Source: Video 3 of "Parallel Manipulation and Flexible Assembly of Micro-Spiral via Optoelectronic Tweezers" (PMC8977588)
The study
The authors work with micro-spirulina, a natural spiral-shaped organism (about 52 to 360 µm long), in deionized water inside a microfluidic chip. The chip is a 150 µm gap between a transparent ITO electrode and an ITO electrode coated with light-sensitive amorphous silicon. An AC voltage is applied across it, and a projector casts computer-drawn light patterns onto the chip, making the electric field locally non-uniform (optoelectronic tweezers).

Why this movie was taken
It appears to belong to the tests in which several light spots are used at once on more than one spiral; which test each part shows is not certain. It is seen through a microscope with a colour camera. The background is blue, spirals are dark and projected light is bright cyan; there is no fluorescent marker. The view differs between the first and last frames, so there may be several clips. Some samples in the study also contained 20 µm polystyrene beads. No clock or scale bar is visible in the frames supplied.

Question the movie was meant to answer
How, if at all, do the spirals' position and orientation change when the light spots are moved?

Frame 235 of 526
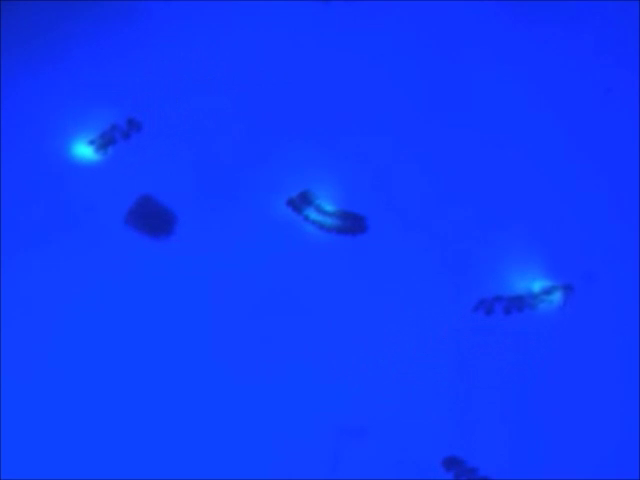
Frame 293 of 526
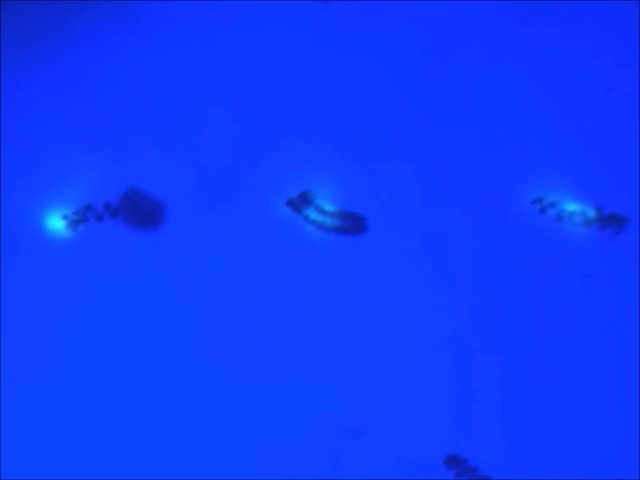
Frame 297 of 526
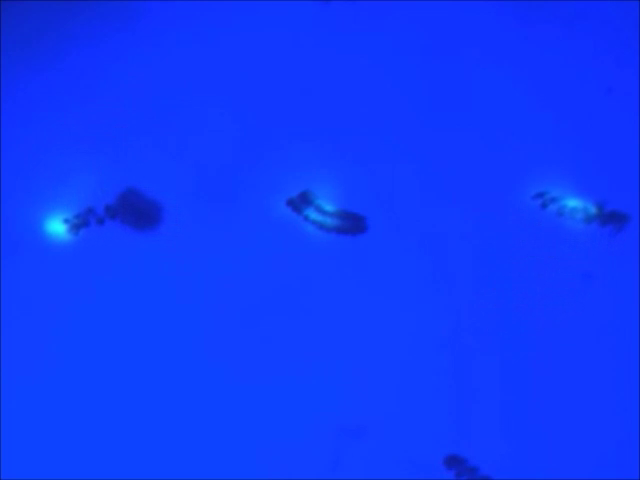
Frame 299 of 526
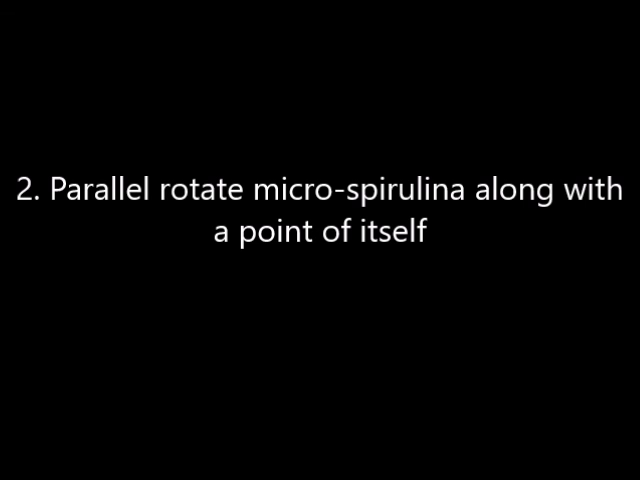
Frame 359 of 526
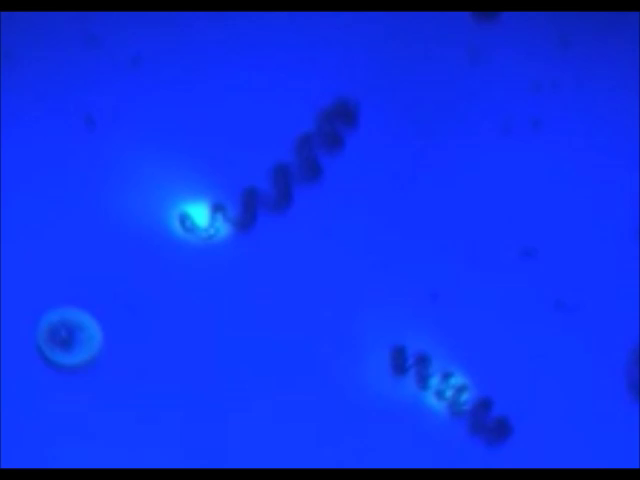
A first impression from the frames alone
The helix's free tail swings toward the barrel spiral, suggesting mutual attraction between two trichomes. Between about frames 273 and 293 the helix's spot descends steeply. A towed filament should then have its tail lag and its axis steepen. Instead the axis flattens, and the unlit tail descends at least as far as the gripped front turns, apparently farther, toward the barrel's level. The barrel meanwhile moves toward the tail, so both partners close the gap. Attraction to the spot, or flow into it, could move the barrel but does not easily explain a tail swinging away from the towing geometry. Like bodies side by side across the field are expected to repel, so attraction would need a height difference, end-to-side contact, charge or mucilage effects, or local flow between the bodies. If real, a lit trichome could gather unlit neighbours. Interaction is an inference, because overlap in projection cannot be told from contact.

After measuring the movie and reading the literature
Towed spiral's loose tail swings towards its neighbour
In one event, a spiral cyanobacterium dragged by a light spot past an unlit one stopped trailing its free tail, which swung towards the neighbour while the neighbour sped up towards it; what pulled them together was not tested.

A spot of light holds one end of a short spirulina helix and drags it in an arc down past an unlit, barrel-shaped spiral. The first reader noticed that the helix's loose tail swings toward the barrel instead of trailing. That is right, in one event. Until about frame 246 the tail lags as a towed rod should, and a drag model fits its axis to within 2 degrees. From about frame 262 the tail falls faster than the spot that tows it: 35 px against 26 px by frame 286, before the outlines visibly meet. The axis flattens from 46 to 31 degrees when towing predicts about 59. No positive drag does this. The frames are continuous.

I tracked three towed free tails, and this is the only one that reverses; it is also the only one with an unlit spiral beside its tail. In Video 2 a helix dragged down with no close neighbour swings to lie straight behind its spot. A second helix there turns and then stalls, so drag alone does not always govern. Also in Video 2, a barrel meeting the bare side of a spot drifts until about 60-70 px away and is then pulled in, so part of the barrel's motion here is ordinary.

Here the barrel quadruples its speed while its distance to the spot changes by only about a tenth. Against distance to the tail the exponent is -2.8, near the -2.5 for the bare spot. This hints that the dark tail attracts. But the two distances shrink together, the barrels differ in size, and at 55 px this one moves at half the bare-spot speed. The barrel also blurs at frames 230-246, which suggests that it lifts or tilts.

The cause is untested. I favour short-range electrical attraction between these two polarisable filaments, at about 55%. Theory says like bodies level across the field repel and those stacked along it attract; a lifted barrel could meet the second case, or the conductive helix could carry the lit field to its far end. Local flow and a change in tilt or grip remain possible. One unlit clump beside a lit chain in Video 1 was not drawn in.

The paper shows the end state in Fig. 6C without comment and models single spirals only. Light-held particles pulling neighbours are published, though there like particles repelled. This is a new case of a known kind, seen once. Repeating the path without the barrel, refocusing, and switching the voltage off before contact would decide it.

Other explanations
1. Barrel drawn only by the spot's dielectrophoresis: surely part of it; Video 2 shows the same pull, and this barrel is larger, which could lengthen its reach. It does not explain the tail's swing. As the whole story about 10%.
2. Local flow (electro-osmosis, or an eddy between bodies): could move both; untested, no tracer nearby. The barrel moving left and slightly up gives no obvious downward push on the tail. About 18%.
3. Change in the helix's grip or depth tilt: it looks foreshortened near frames 259-273 and longer later, bearing was already flat at 250-262 (k = -0.06), and the Video 2 right helix stalls at about -48 deg while towed at 245-285 (k = -0.06), so drag alone does not always govern. A stall is not a reversal. About 14%, or a contributor.
4. Drift, splice or tracking artefact: the central helix components stay in place, frames are continuous, the tail is visible. Under 3%.
5. Mucilage or adhesion: may act after outlines meet; an invisible strand before that cannot be excluded.

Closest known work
PMC12245005 (opened, passages), nearest: in optoelectronic tweezers a light-held particle attracts or repels others by particle-induced dielectrophoresis and extends the trap's reach 2-3 fold. Same: a light-held body acting as intermediary on a neighbour. Differs: there, like particles repel and unlike ones attract; here two spirulina close on each other. Left as new: one such closing between two natural helices, with the towed one's free tail turning against drag.
PMC6190311 (opened, passages): theory; like bodies level across the field repel, like bodies chain along the field. Spheres in a uniform field.
PMC5371777 (opened, passages): chaining of phytoplankton by AC field; no light, no towing.
PMC8000357 (opened, passages): same group; spirulina attracted to a light spot, and Euglena stands upright before being drawn in, which fits the barrel's defocus; no pair interaction of spirals in the passages read.
PMC12113738 (search opening only; not opened): model of curved particles that rotate and attract in a DC field.
PMC5013433 (search opening only; not opened): metal beads in optoelectronic tweezers.

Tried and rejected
The first tail tracker failed near the spot's dark rim and lost the tail at contact; replaced by annulus tracking, whose tail point is the centroid of the outer turns, not the tip. Bearing from the spot centre underestimates rotation because of off-axis grip (k = 0.42), so the turn-to-tail axis was also used; the Video 2 controls were fitted by bearing only. The barrel's heading lies between the directions to spot and tail, so it does not decide between them. Stray glow pulling the tail rejected by eye: the faint glow lies above the helix, the tail moves down. Video 1 joining events, viewed only, could not separate neighbour from spot. Comparing Video 2 speeds assumes similar playback rate and magnification.

